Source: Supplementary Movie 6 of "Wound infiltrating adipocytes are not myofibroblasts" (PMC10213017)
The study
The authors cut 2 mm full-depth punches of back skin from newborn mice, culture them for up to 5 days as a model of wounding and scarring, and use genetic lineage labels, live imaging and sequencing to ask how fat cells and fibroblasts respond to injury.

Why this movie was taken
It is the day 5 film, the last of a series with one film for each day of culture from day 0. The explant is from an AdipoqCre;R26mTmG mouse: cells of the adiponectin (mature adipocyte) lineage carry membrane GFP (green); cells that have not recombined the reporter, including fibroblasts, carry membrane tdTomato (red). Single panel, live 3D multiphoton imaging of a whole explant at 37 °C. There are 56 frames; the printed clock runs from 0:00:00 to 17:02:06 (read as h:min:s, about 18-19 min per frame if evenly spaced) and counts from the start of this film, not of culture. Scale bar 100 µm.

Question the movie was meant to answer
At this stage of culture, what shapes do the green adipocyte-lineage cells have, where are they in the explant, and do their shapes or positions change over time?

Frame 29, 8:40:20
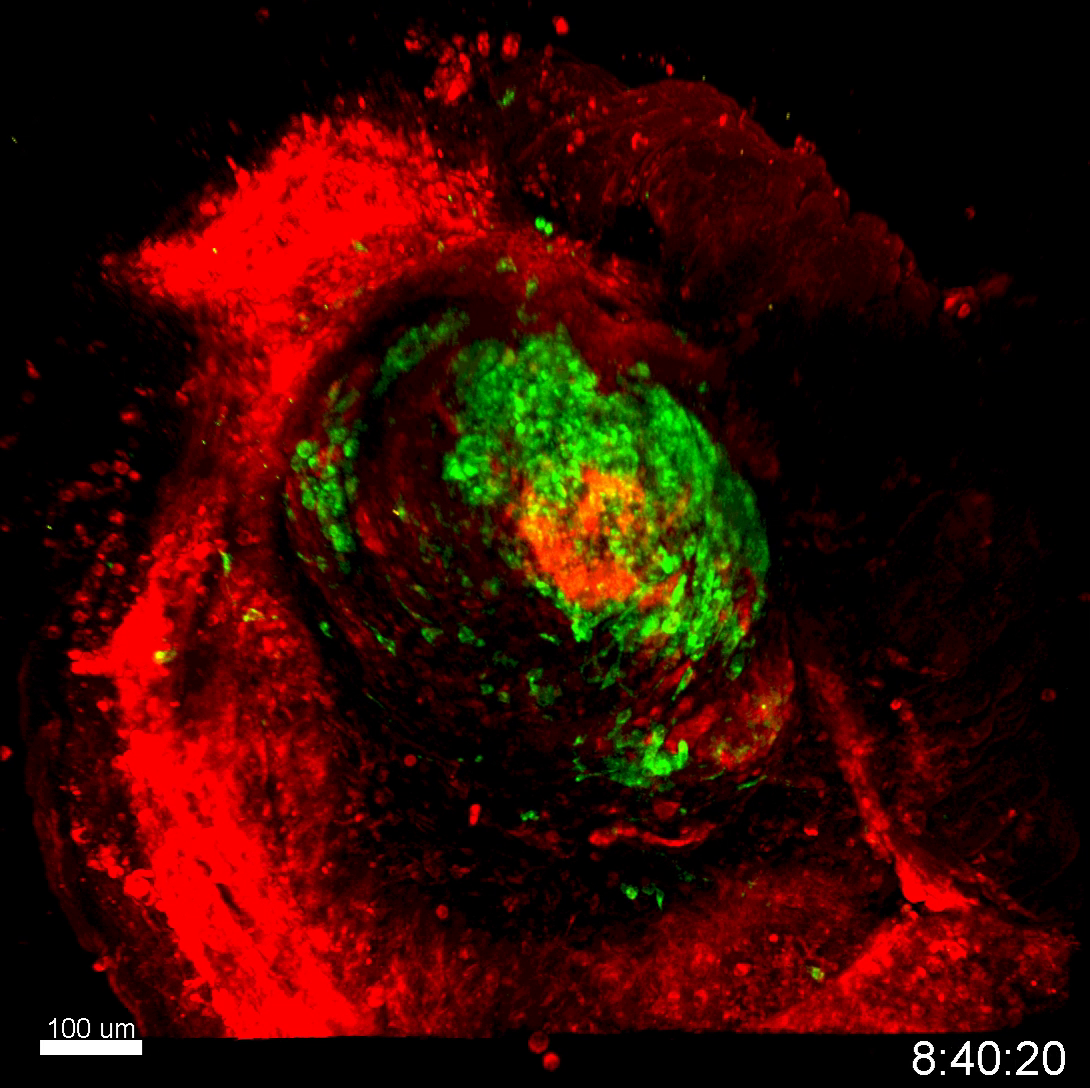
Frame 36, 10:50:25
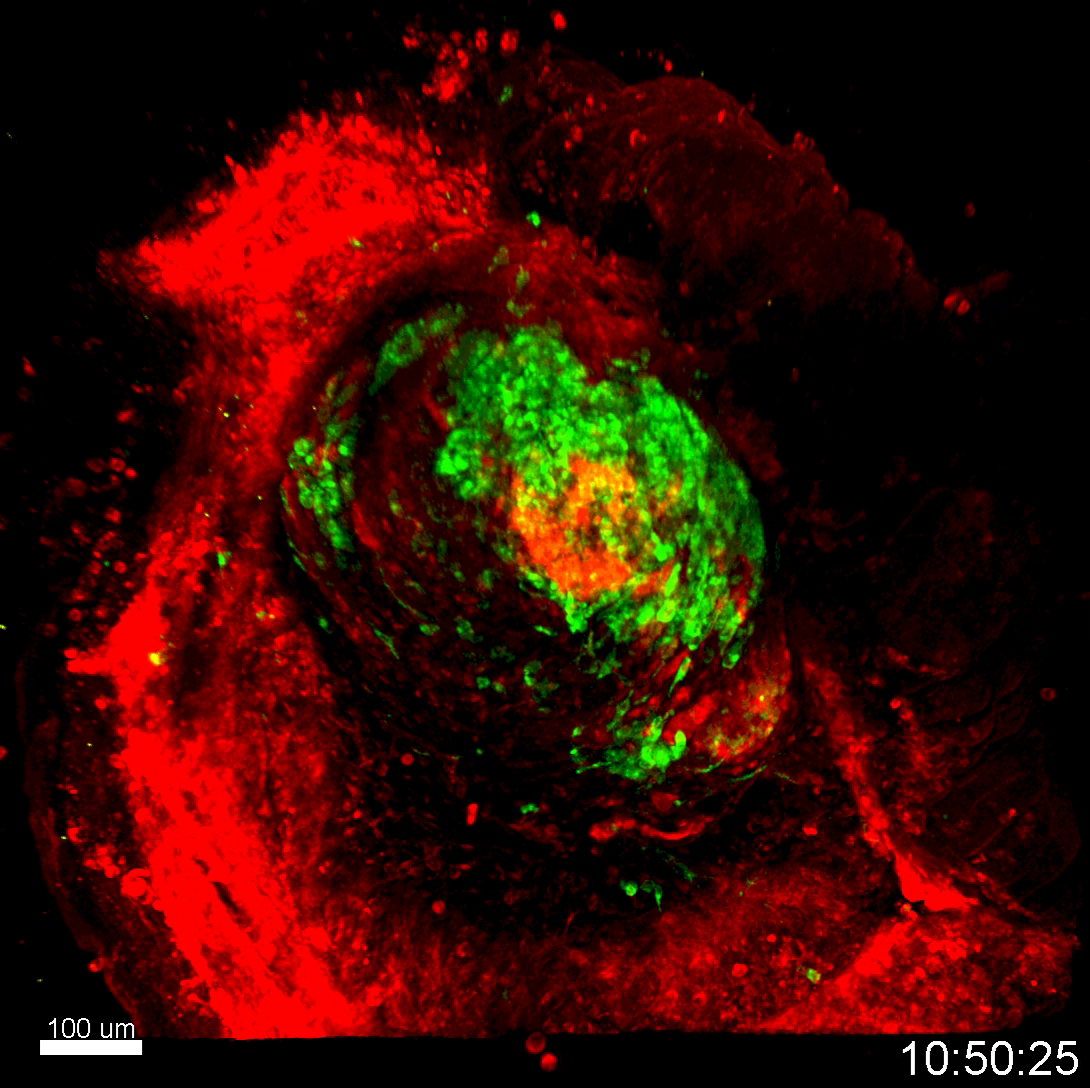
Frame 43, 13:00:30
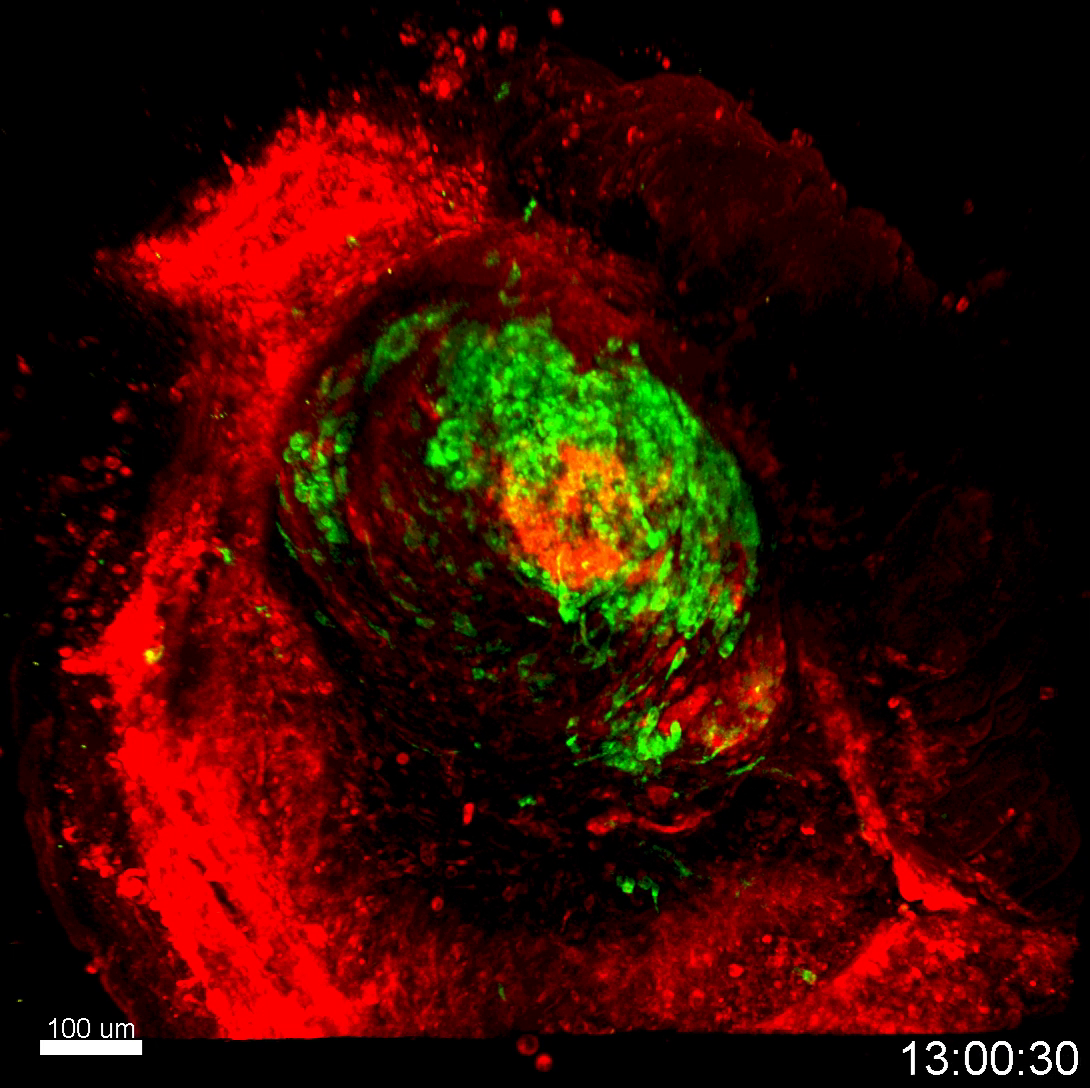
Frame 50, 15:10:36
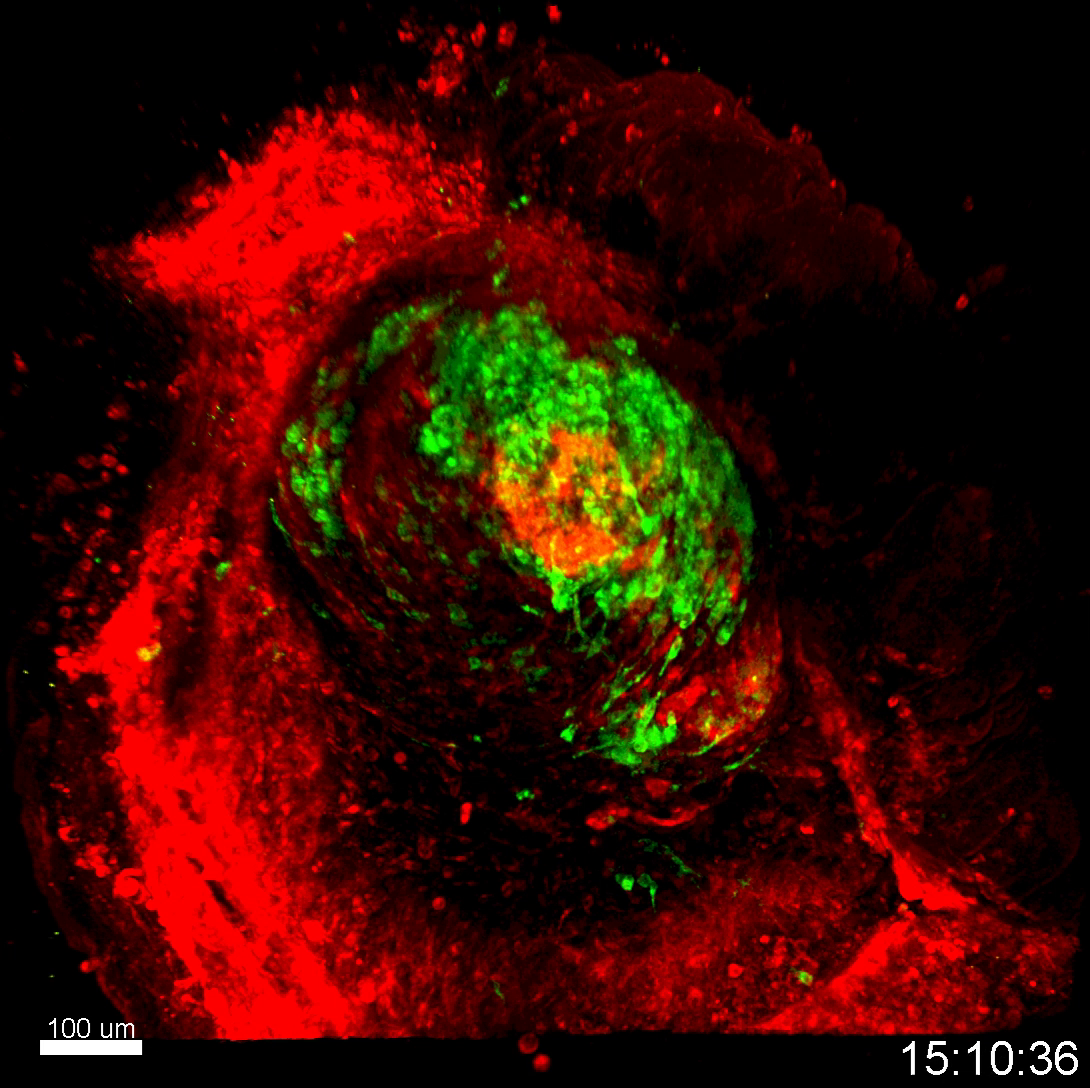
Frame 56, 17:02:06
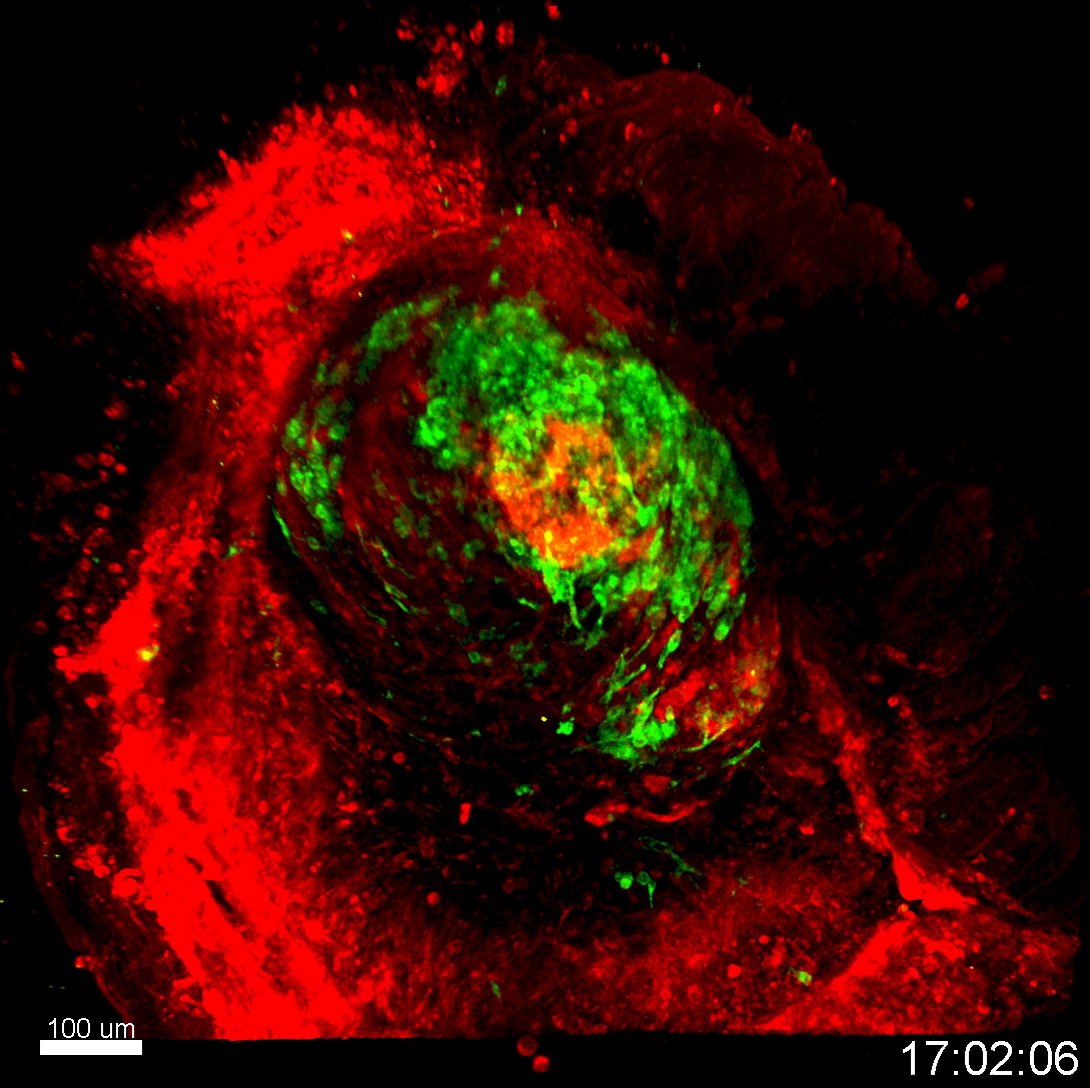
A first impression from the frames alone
Forked GFP-positive strands form at the trailing edge of the moving patch. Seen: a faint network becomes recognisable below the patch by about 8:40, gains a straight stalk by 10:50, and is a clear fork by the end, travelling with the patch. It lies on the side the patch is moving away from. Known: retraction fibres and tethers form where cells are pulled off an attachment, and branched shapes are atypical of lipid-filled adipocytes. Inference: this could be a process-bearing adipocyte-lineage cell, a tether pulled out behind the moving tissue, or a GFP-carrying cell on a vessel or nerve. Emergence from depth could mimic growth.

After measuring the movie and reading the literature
Fat-lineage cell seems to extend an arm
In one cultured skin wound, a branched fat-lineage cell already visible beside the fat patch appears to gain a second arm that advances along a thin red line toward the patch, which fits the shape changes the authors already describe and does not look like a thread pulled out behind moving tissue, although tilting into view from depth is not ruled out.

The test that would settle this, the original z-slices, cannot be run; the film is a projection, and this is one fork in one film. Within that limit, the fork is real, but the first reader's timing and tether idea need changing.

Most of the fork is not new. A spiky green body, a right arm and loose branches sit beside the patch in frames 4-16, fade around frames 18-26 and return. The whole film dims and partly recovers over that time, and a separate branched cell almost vanishes and comes back. The 'network becoming recognisable' is therefore largely recovered visibility.

The left stalk is different. Relative to the body's brightness, its place reads 0.21 at frame 4, falls to 0.01-0.04 by frames 19-28, then jumps to 0.69 at frame 34 and about 1 later. Rows light up in order, from near the body outward, at roughly 7-8 µm per hour. The arm runs toward the patch while the patch-to-body gap stays at 36-40 pixels. A tether drawn out by the patch should lengthen with a widening gap; the gap did not widen.

A thin red line lay on that path beforehand. Most of the red seen in the stalk was already there, with only a modest rise as the green arrived. So double labelling is not shown, in keeping with 0 fused cells in Supplementary Fig. 3. Whether the line guides the arm, and whether it is vessel, nerve or fibroblast, is untested.

Some measurements go against growth. The right arm, the left branch and strands lower down also brighten late. A tilted rod rising from depth could light up in order too. I put an extending cell at about 60% and tilt or emergence at about 30%.

The behaviour is ordinary for these cells. Branched green cells appear in three of four other films (days 2, 3 and 4), with mostly rounded cells on day 0. One day 4 cell extends about 51 µm in three hours, with negligible drift. The paper reports long filopodial extensions, Perilipin1 in branched cells and forked or Y-shaped cells in Supplementary Figs 2b and 3a. Day 4 and 5 explants in Supplementary Fig. 4 contain elongated and branched cells as well.

What is left as new is small: one arm, on day 5, when the authors stress rounding, on the path of an unidentified red line. Z-slices and vessel and nerve stains would decide it.

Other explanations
1) Tilt or rise from depth plus signal recovery (about 30%). For: film-wide dip and partial recovery; another branched cell fades and returns; right arm, left branch and lower strands brighten late; a tilted rod rising into view would also light up in order. Against: the stalk far exceeds its early body-normalised value, and the red line was already visible on its path, though perhaps at another depth. It probably does explain the 'network becomes recognisable' step. 2) Tether or retraction fibre behind the patch (about 5%). For: below a patch that moves up in the second half. Against: fills from the body toward the patch; gap does not lengthen. A laser cut was not possible. 3) Separate GFP cell on a vessel or nerve, or newly recombined cell keeping tdTomato (about 5%). For: yellow stalk. Against: most of the red was there before the green; no vessel, nerve or perivascular marker.

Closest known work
PMC10213017 (opened, source) is the nearest: same lineage and explant, branched and process-extending shapes, Y-shaped cells pictured. Left as new: only that one such arm appears on day 5, at the patch border, on the path of a red line. PMC6113741 (opened, passages): Drosophila fat body cells swim to wounds by peristalsis and form lamellipodia there; same idea of motile fat cells, different mode and animal. Abstract openings only: PMC7442643 (adipocyte identity loss under TGF-beta, live imaging), PMC8194079 (NG2+ perivascular cells in mouse skin, bears on rival 3), PMC4553238 (Schwann cells use vessels as tracks; other cells).

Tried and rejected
Retraction tether as main account: direction and constant gap speak against it. Whole network new at 8:40: rejected. General brightness recovery as the sole cause of the stalk: not supported after body normalisation, but regional brightening remains. Doubly labelled stalk: suggested by the stalk-body colour difference, weakened because the red line was there first. Identity of the red line: no markers. An ROI for the lower branched cell missed it at first, corrected in checks.

